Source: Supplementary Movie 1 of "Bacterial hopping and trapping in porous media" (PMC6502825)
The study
The authors mix swimming Escherichia coli at low density into transparent, jammed packings of swollen hydrogel particles (about 10 µm across, in liquid LB medium), film individual cells by confocal microscopy, and compare their motion with that of cells in unconfined liquid, where E. coli shows run-and-tumble swimming.

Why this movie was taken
It is an example of one cell inside a medium with a characteristic pore size of 2.5 µm. The cell is E. coli W3110, which constitutively expresses GFP throughout the cytoplasm, so green shows the cell body. Flagella are not labelled and the hydrogel particles and pores are not visible (black background). Single panel. The methods describe a 79 µm thick optical slice, imaged at 30 °C every 69 ms, at least 100 µm from the chamber bottom; motion is therefore seen as a 2D projection. The printed clock runs from 0.00 to 6.16 s. Scale bar 10 µm.

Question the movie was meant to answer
How does an individual bacterium move through the pore space over time, in terms of its position, speed, direction and body orientation?

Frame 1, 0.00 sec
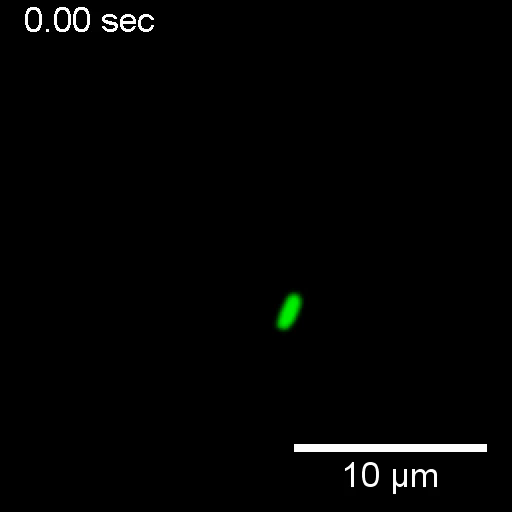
The system is a single *E. coli* cell in the liquid-filled gaps between jammed hydrogel particles. It is a rod driven by several helical flagella, each turned by a rotary motor that runs on proton flow across the inner membrane. In unconfined liquid, counterclockwise rotation gathers the flagella into a bundle that pushes the cell forward in a run. When CheY-P makes one or more motors switch to clockwise, the bundle comes apart and the cell tumbles to a new heading. That reorientation needs room for both the body and the flagella, which typically extend several micrometres beyond it. The experiment asks what happens to this cycle when pore walls are within about a cell length.

Cytoplasmic GFP fills one straight rod about 2 µm long and just under 1 µm wide, with no visible constriction at midcell. The body is therefore narrower than the 2.5 µm characteristic pore size but nearly as long, so it should fit through many pores yet probably has little room to turn in the tighter ones. Its sharp, elongated outline suggests that it lies largely in the image plane, although a tilt would shorten it in projection. One frame cannot show whether it is running, tumbling or stuck, nor which pole leads, because the flagella are unlabelled.

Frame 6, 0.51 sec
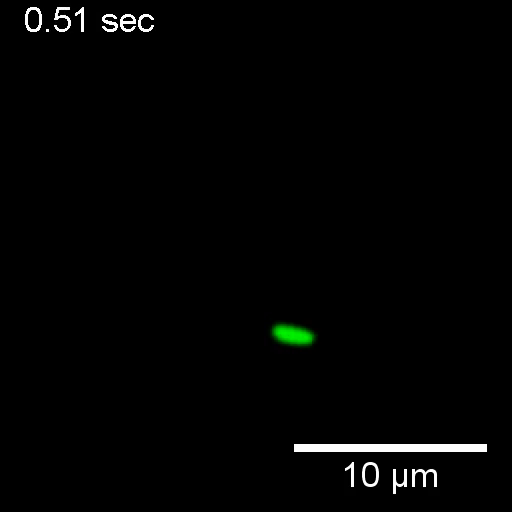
The cell is active but trapped: it turns vigorously inside what is probably one pore pocket, without finding a way out. Its centre shifts by about 1 µm over most 0.1 s intervals, but these steps double back, leaving it only about 1.2 µm from its start after half a second. The body swings from steep to nearly perpendicular and back again, with turns of roughly 60-90° in about 0.1 s. Brownian rotation of a 2 µm rod would typically give only around 10° in that time, so flagellar motors are probably driving the turning.

At 0.40 s the rod looks foreshortened, then regains its full length by 0.51 s, consistent with a brief tilt out of the image plane. This pocket therefore gives the body room to reorient. Walls probably block its thrust, perhaps while the bundle repeatedly loosens and re-forms. An ordinary prolonged tumble could look similar over so short a time, and the unlabelled flagella cannot settle it.

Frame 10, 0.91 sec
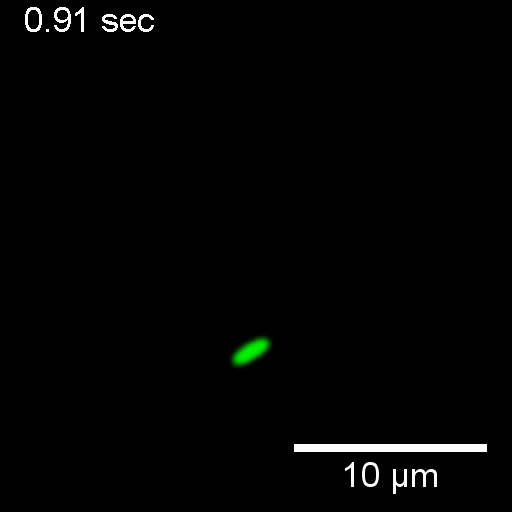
The cell turns inside its pocket, then makes a short directed move out of it. Until 0.71 s it stays nearly in place, shifting only about 0.4 µm per 0.1 s while its body swings. By 0.81 s the axis has turned about 60°, and the cell then takes two successive steps of about 1.3 µm in nearly the same direction, roughly 13 µm/s. In the second step the body lies within several degrees of its travel, as expected if a re-formed flagellar bundle is pushing behind the leading pole. Reorientation before the move suggests that turning aligned the body with an opening. The walls are unseen, though, and two steps could still be a move within a larger pocket rather than the start of a run.

At 0.71 s the rod is briefly dim and short, perhaps because it tilted or moved out of focus; cytoplasmic GFP cannot be lost and remade within 0.1 s.

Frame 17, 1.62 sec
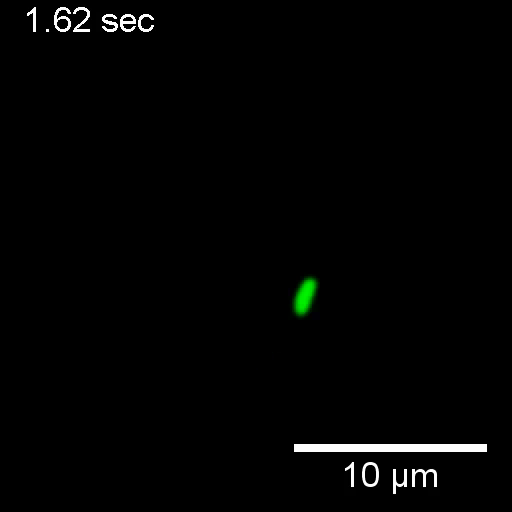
The cell lodges in a tight spot for about half a second, then backs out and speeds away. From 0.91 to 1.41 s its centre stays within roughly 0.1 µm, less than free Brownian motion would typically give, so the surrounding gel probably grips it. The axis rocks only about 10-15° between most frames, unlike the large swings in the first pocket. Motor torque from a still-turning bundle could cause this, though thermal motion could contribute; trapped cells with labelled flagella in this study's companion movies keep their bundle while held.

The cell then moves about 1.5 µm by 1.51 s and 2.6 µm by 1.62 s, roughly 15 then 25 µm/s. Its heading is almost exactly opposite to the one that brought it in: at 1.51 s it lies within about 0.25 µm of its place at 0.81 s, with nearly the same axis. No turn-round is visible, so the formerly trailing pole probably now leads. In swarms, jammed *E. coli* can stop, move the bundle to the other pole and leave backwards without turning [PMC7326100], which would suit a dead end here. Path and body both turn about 30° in the last step, perhaps steered by a curved pore wall. The flagella that released it are unseen.

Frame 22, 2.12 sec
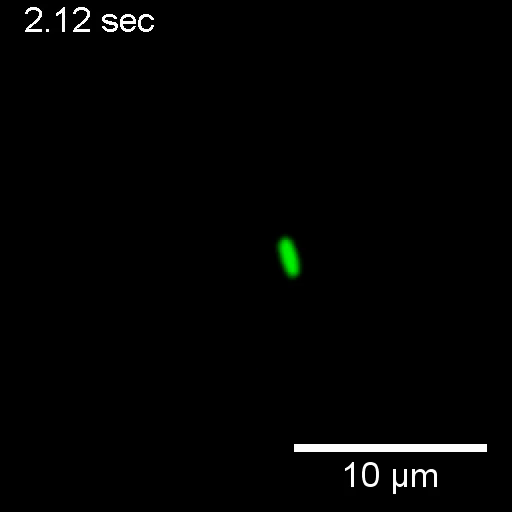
The cell is caught again almost at once, swings round, and leaves along a new heading. The fast move ending at 1.62 s was therefore another short hop, not a lasting escape. Until 1.82 s its centre shifts only about 0.2-0.5 µm per 0.1 s, while the axis turns roughly 25-30° and then about 80°. This pocket evidently leaves more room to rotate than the last tight spot. Turns this large again suggest motor torque, probably as flagella unbundle and re-form. The rod is short and dimmer toward one end at 1.82 s, consistent with a tilt out of plane.

The cell then slides about 1.1, 0.7 and 0.4 µm in successive 0.1 s intervals, slowing from roughly 11 to 4 µm/s. Path and body come into line within a few degrees, as expected if a bundle pushes the rod along a narrow passage. The slowing probably reflects a tightening pore or gel contact, though motion in depth would also shorten projected steps.

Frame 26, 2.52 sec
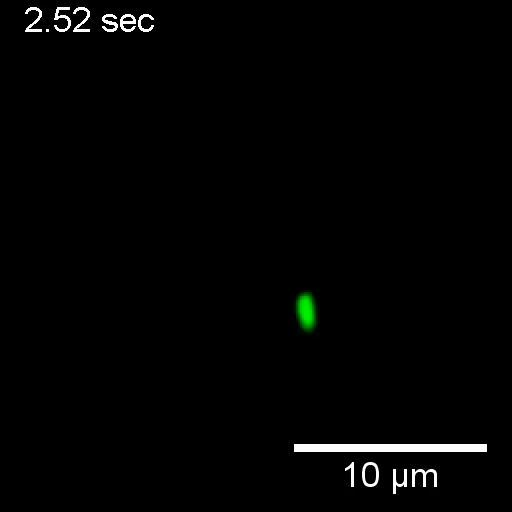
The cell stalls in a narrow spot for about 0.3 s, pivots, then shoots back out the way it came. The slowing at 2.12 s was therefore the start of another trap, which fits a tightening passage or gel contact. Until 2.32 s its centre stays within roughly 0.1 µm and its axis changes by only a few degrees, so the gel probably grips the rod, as in the earlier tight spot.

By 2.42 s the body has swung about 25° with almost no net displacement. That exceeds the roughly 10° expected from free thermal rotation, so motor torque probably drove it, perhaps as flagella unbundled. The cell then moves about 2.8 µm in 0.1 s, near 28 µm/s, fast for *E. coli* even in open liquid. Its path is almost exactly opposite to the slide that carried it in, and the body never shows a turn-round, so it has probably reversed out of a second dead end with the other pole leading. It ends with its body within about 10° of its path, consistent with a re-formed bundle pushing it lengthwise. The pivot probably freed the rod from the wall, though the order of events alone cannot prove this, and a flip between frames is possible.

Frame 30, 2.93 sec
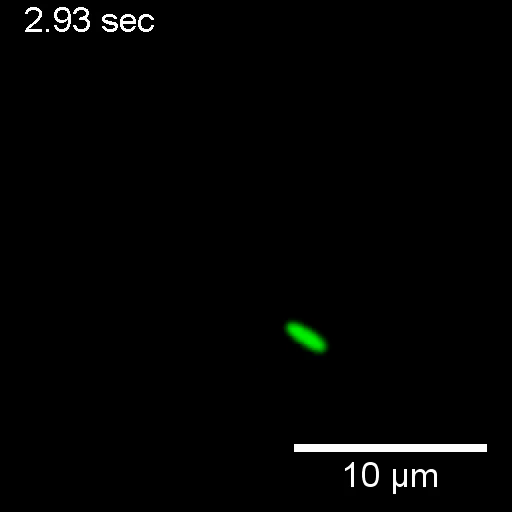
The cell's fast exit ends in another trap, where it turns and shuttles back and forth; the burst ending at 2.52 s was therefore another short hop. By 2.63 s its centre has moved about 1.1 µm further, roughly along the earlier body axis, but the rod has swung nearly 90° and now lies across that path. A gel wall may have stopped the leading pole while flagellar torque swung the body round, although a tumble beginning at that moment would look much the same.

The cell then slides about 0.8 µm roughly along its new axis, reverses by nearly 0.4 µm and continues another 0.35 µm, ending only about 1.3 µm from where it began. Its axis turns a little over 20°, holds, then turns about 20° more. This pocket thus leaves more freedom than the tight spots that held the cell almost still. The doubling back could reflect blocked thrust, repeated unbundling or rebound from compliant gel. By 2.93 s the rod looks longer, probably because it has levelled into the image plane.

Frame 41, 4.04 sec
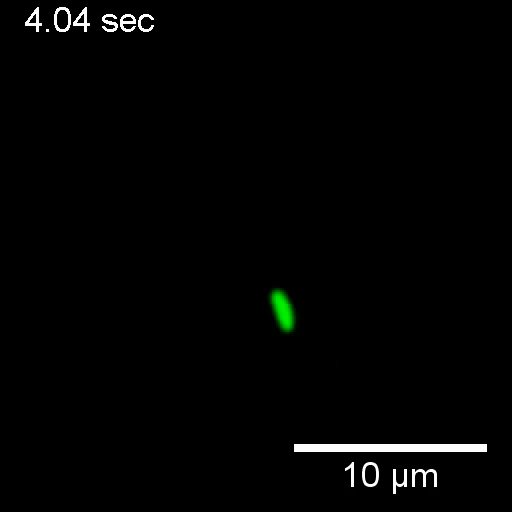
The cell wedges itself into its longest trap so far, then backs out and travels away. By 3.03 s it has slid about 0.6 µm deeper, roughly along its axis, and by 3.13 s it has turned about 25°. Its centre stays within about 0.1 µm from 3.03 to 3.84 s, so the gel probably grips the rod for about 0.8 s. While held, its axis rocks only about 5-10°, which motor torque or thermal motion could explain.

By 4.04 s the cell has moved about 2.4 µm, averaging at least 12 µm/s, broadly opposite to its last slide. On the way the axis swings about 25° one way and then 35-40° back, as if it were weaving past walls, but nothing suggests that the body turned round. The formerly trailing pole therefore probably leads, as in its exits from the two earlier tight spots. All three grips have now ended in a near-reversal, which suggests that this cell leaves dead ends mainly by backing up. Body and net path differ by about 30° at the end, perhaps because the route bends. The flagella are unseen, and it is too early to call this a sustained run.

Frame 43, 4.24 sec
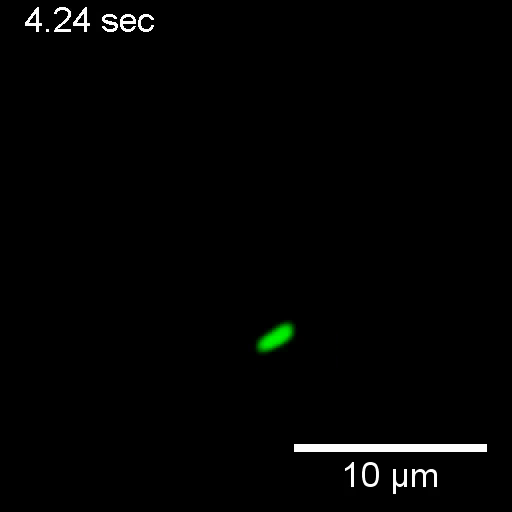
The cell's retreat ends in a brief stop. It then turns back and moves on while swinging to a new orientation, so the exit by 4.04 s was another short hop. By 4.14 s its centre has shifted only about 0.15 µm and its axis by about 5°. The rod looks slightly shorter, perhaps from a small tilt. This stop is much shorter than the preceding trap.

By 4.24 s the cell has moved about 1.6 µm, near 16 µm/s, on a heading roughly 120° from its retreat, and its axis has turned about 70° or more. Flagellar thrust is probably driving it, because this exceeds what diffusion would typically give. The body ends about 45° off its path, unlike the earlier aligned slides. A wall may have deflected the leading pole while the bundle kept pushing, or the flagella may have unbundled and re-formed on a new heading. Either would require a pore wide enough to turn in. The frame interval hides whether the turn came before or after the advance, and therefore which pole leads.

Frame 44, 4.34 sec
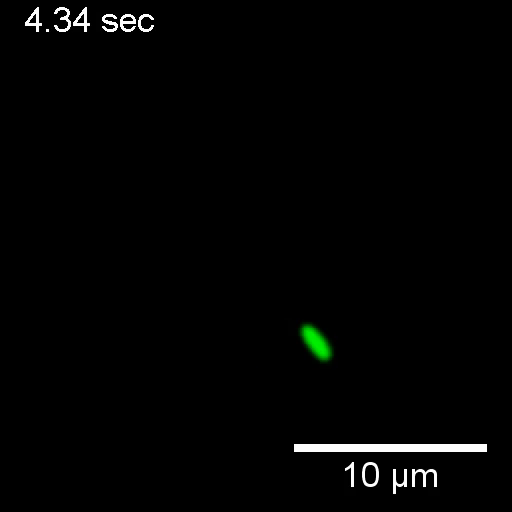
The cell swings almost a right angle and swims back into the spot that held it longest. Its centre moves about 2.1 µm, near 21 µm/s, a little faster than in the previous step, and the axis turns about 85°. That is far beyond thermal rotation, so flagellar motors are probably driving both motions. It arrives within about 0.1 µm of where it was gripped until 3.84 s, with its axis within 10° of its orientation then, only half a second after backing out. It has thus made a small loop through connected pores and re-entered what is probably the same dead end, although projection could superimpose two pockets at different depths.

The net path nearly bisects the old and new axes, lying about 45° from each. This is expected if one pole leads along a curved route with a radius of about 1.5 µm, plausible among 2.5 µm pores, with the wall steering the rod as the bundle pushes. A tumble partway, as flagella unbundle and re-form, could give the same endpoints. The match in both place and angle suggests that the walls guide the rod into one fit. Whether the gel will grip it again cannot yet be seen.

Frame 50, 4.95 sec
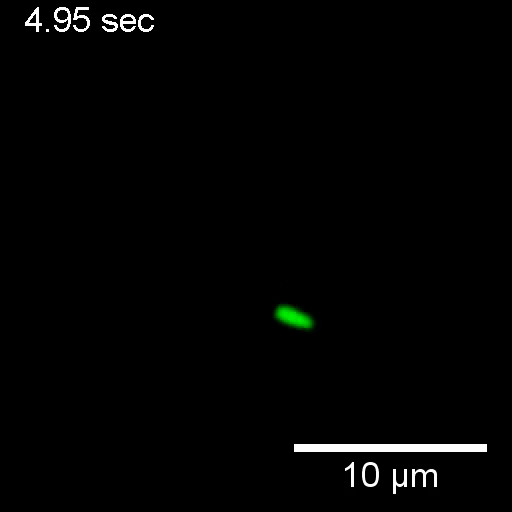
The cell is gripped for about 0.4 s in the place that held it before, then pulls free and leaves more slowly than in its recent bursts. Until 4.75 s its centre stays within roughly 0.1 µm and its axis drifts by only about 5°, so the gel probably holds body, flagella or both. Being stopped twice at one point, at nearly one angle, favours a trap set by the pore's shape over a chance pause of the motors.

The cell then moves about 0.9 and 0.85 µm in successive 0.1 s intervals, near 8-9 µm/s. It heads about 140° away from its approach, close to the heading of its previous escape from here, so it probably backs out again by the same opening. The first step runs within several degrees of its long axis, as expected if a bundle pushes it lengthwise. In the second, the body turns about 20° away from its path, ending some 30-35° off it. A wall may be deflecting one pole, or the bundle may be loosening again. The brief dimming at 4.85 s suggests movement in depth, which would make projected speed an underestimate. What released it remains unseen.

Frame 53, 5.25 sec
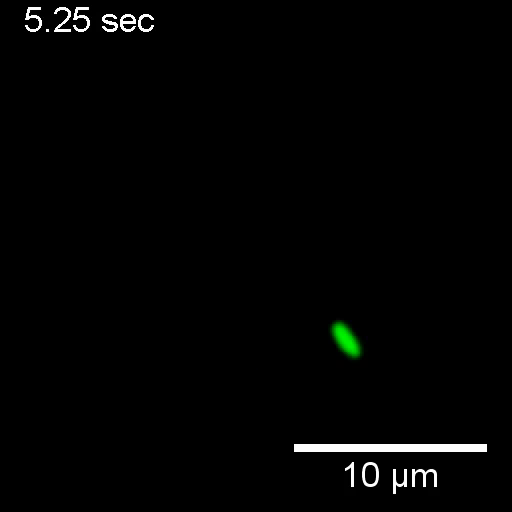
The cell pivots, slides a short way, then turns sharply and shoots off in its fastest step so far. By 5.05 s the axis has swung about 50° and the centre has moved 1.1 µm, mostly sideways. If the poles are matched by the smaller turn, one shifts only about 0.3-0.4 µm while the other sweeps roughly 2 µm, so gel contact, or flagella snagged near that end, may have made a hinge. Motor torque probably drives a swing this large.

By 5.15 s the cell has advanced another 1.0 µm, roughly lengthwise, and looks foreshortened, consistent with tilting into depth. It then turns about 80° or more and covers 3.1 µm by 5.25 s, about 30 µm/s. The net path lies within a few degrees of the final axis, suggesting that most of the turn came early and thrust from a re-formed bundle followed. A brief tumble fits, though deflection by a wall could also turn it. Whether this hop becomes a longer run remains open.

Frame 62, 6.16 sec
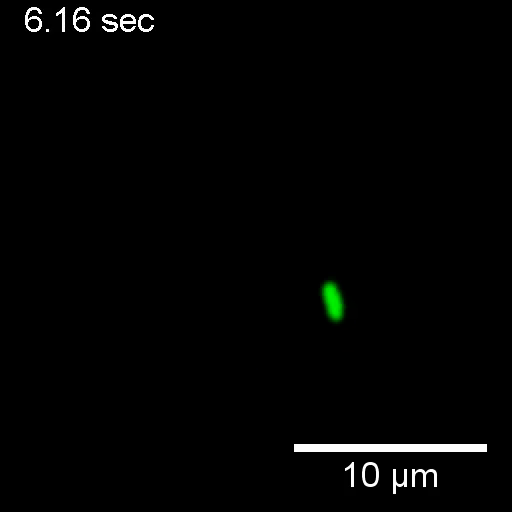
The cell runs into one more trap, is held for about 0.6 s, then backs out, broadly the way it went in. This settles the open question: the fast step ending at 5.25 s was another hop. By 5.35 s it has slid only about 0.4 µm further and turned about 10°. It then stays within roughly 0.1 µm and rocks by only several degrees until 5.96 s, so the gel probably grips it.

By 6.06 s it has moved about 1.2 µm almost opposite to that last slide, then covers another 1.3 µm in 0.1 s, about 12-13 µm/s. The axis swings about 35° one way and 25-30° back, as if weaving past walls. The old trailing pole probably leads, perhaps after the bundle re-formed there, though an unseen flip is possible. Every tight grip so far has ended with the cell reversing or nearly reversing.

Over these 6.2 s the cell alternates short hops with pauses of up to about 0.8 s. In open liquid, runs last about 1 s and tumbles about 0.1 s on average [PMC3329434], so confinement probably cuts runs short and prolongs the pauses.

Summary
Rotary flagellar motors drive this *E. coli* rod through liquid-filled pores about as wide as the cell is long, and the gel repeatedly stops it. The cell alternates short hops with traps. In roomy traps (0-0.71, 1.62-1.82, 2.63-2.93 s), its body turns widely with little progress, probably by motor torque. In tight ones (0.91-1.41, 2.12-2.32, 3.03-3.84, 4.34-4.75, 5.35-5.96 s), its centre stays within roughly 0.1 µm and its axis only rocks, so the gel probably grips it. It leaves all five tight traps backwards, 140-180° from its entry, with no visible turn-round. Between traps it hops 1-3 µm per 0.1 s, reaching about 30 µm/s by 5.25 s. Thus its motors still deliver strong thrust, and confinement rather than weak propulsion probably limits its travel. Despite about 38 µm of summed steps by 6.16 s, it is then only about 2.3 µm from its start. Release probably follows flagellar unbundling and re-bundling along an open path, but that machinery is unseen here.

The recording runs on past the last note. The cell lingers within about a micrometre for roughly 2.5 s (about 6.7-9.2 s), then travels about 6 µm between 9.7 and 10.1 s and leaves the field by about 11.3 s, some 16 µm from its start. Escape over longer distances is therefore possible, but rare.

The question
The movie answers clearly for this cell's projected motion: it hops and gets trapped, with directed stretches interrupted by confinement. Position is nearly fixed from 3.03 to 3.84 s, then shifts 2.4 µm by 4.04 s. Speed ranges from near zero to about 28-30 µm/s (2.52, 5.25 s). Direction changes mostly around traps, including near-reversals at 1.51, 2.52, 4.04 and 6.06 s. The body often aligns with travel during hops (0.91, 2.12, 5.25 s), but not always (4.24, 4.34 s). It answers only partly why: walls, flagella and depth are unseen, and one cell cannot give the distribution of hop lengths or trapping times.

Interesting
1. The cell backs out of dead ends apparently without turning (1.51, 2.52, 4.04, 6.06 s, and less exactly 4.85 s), perhaps by moving its bundle to the other pole. Good confidence in the reversed paths, moderate in the mechanism, since a flip between frames remains possible. In both companion movies with labelled flagella, a trapped cell keeps its bundle at one end, then splays it, re-forms it at the other end and leaves the opposite way. Label flagella and one pole in cells like this one, and film faster.

2. Grip and free rotation may be different traps: near-zero motion suggests gel contact or snagged flagella, while wide turning suggests a pocket with blocked exits. Moderate confidence in two behaviours, low in their causes. Image the pores together with cell and flagella, and compare motor-paralysed cells with smooth-swimming *cheY* mutants. The mutants need not be stuck: jammed *cheY* deletion cells in swarms reverse about as often as wild type without motor switching [PMC7326100]. The comparison would test whether switching is needed here.

3. The cell revisits traps. At 4.34 s it returns to within 0.1 µm of the spot that held it from 3.03 to 3.84 s, at nearly the same angle, is held again, and leaves on nearly the same heading. After the last note, at about 6.7-7.1 s, it is held again within about 0.1 µm of its 2.12-2.42 s trap. Moderate to high confidence, because place and axis both match, although projection could superimpose separate pockets. This suggests that pore geometry, more than the timing of motor switching, sets where the cell stops. Track in three dimensions and map trap positions over many cells to test it.

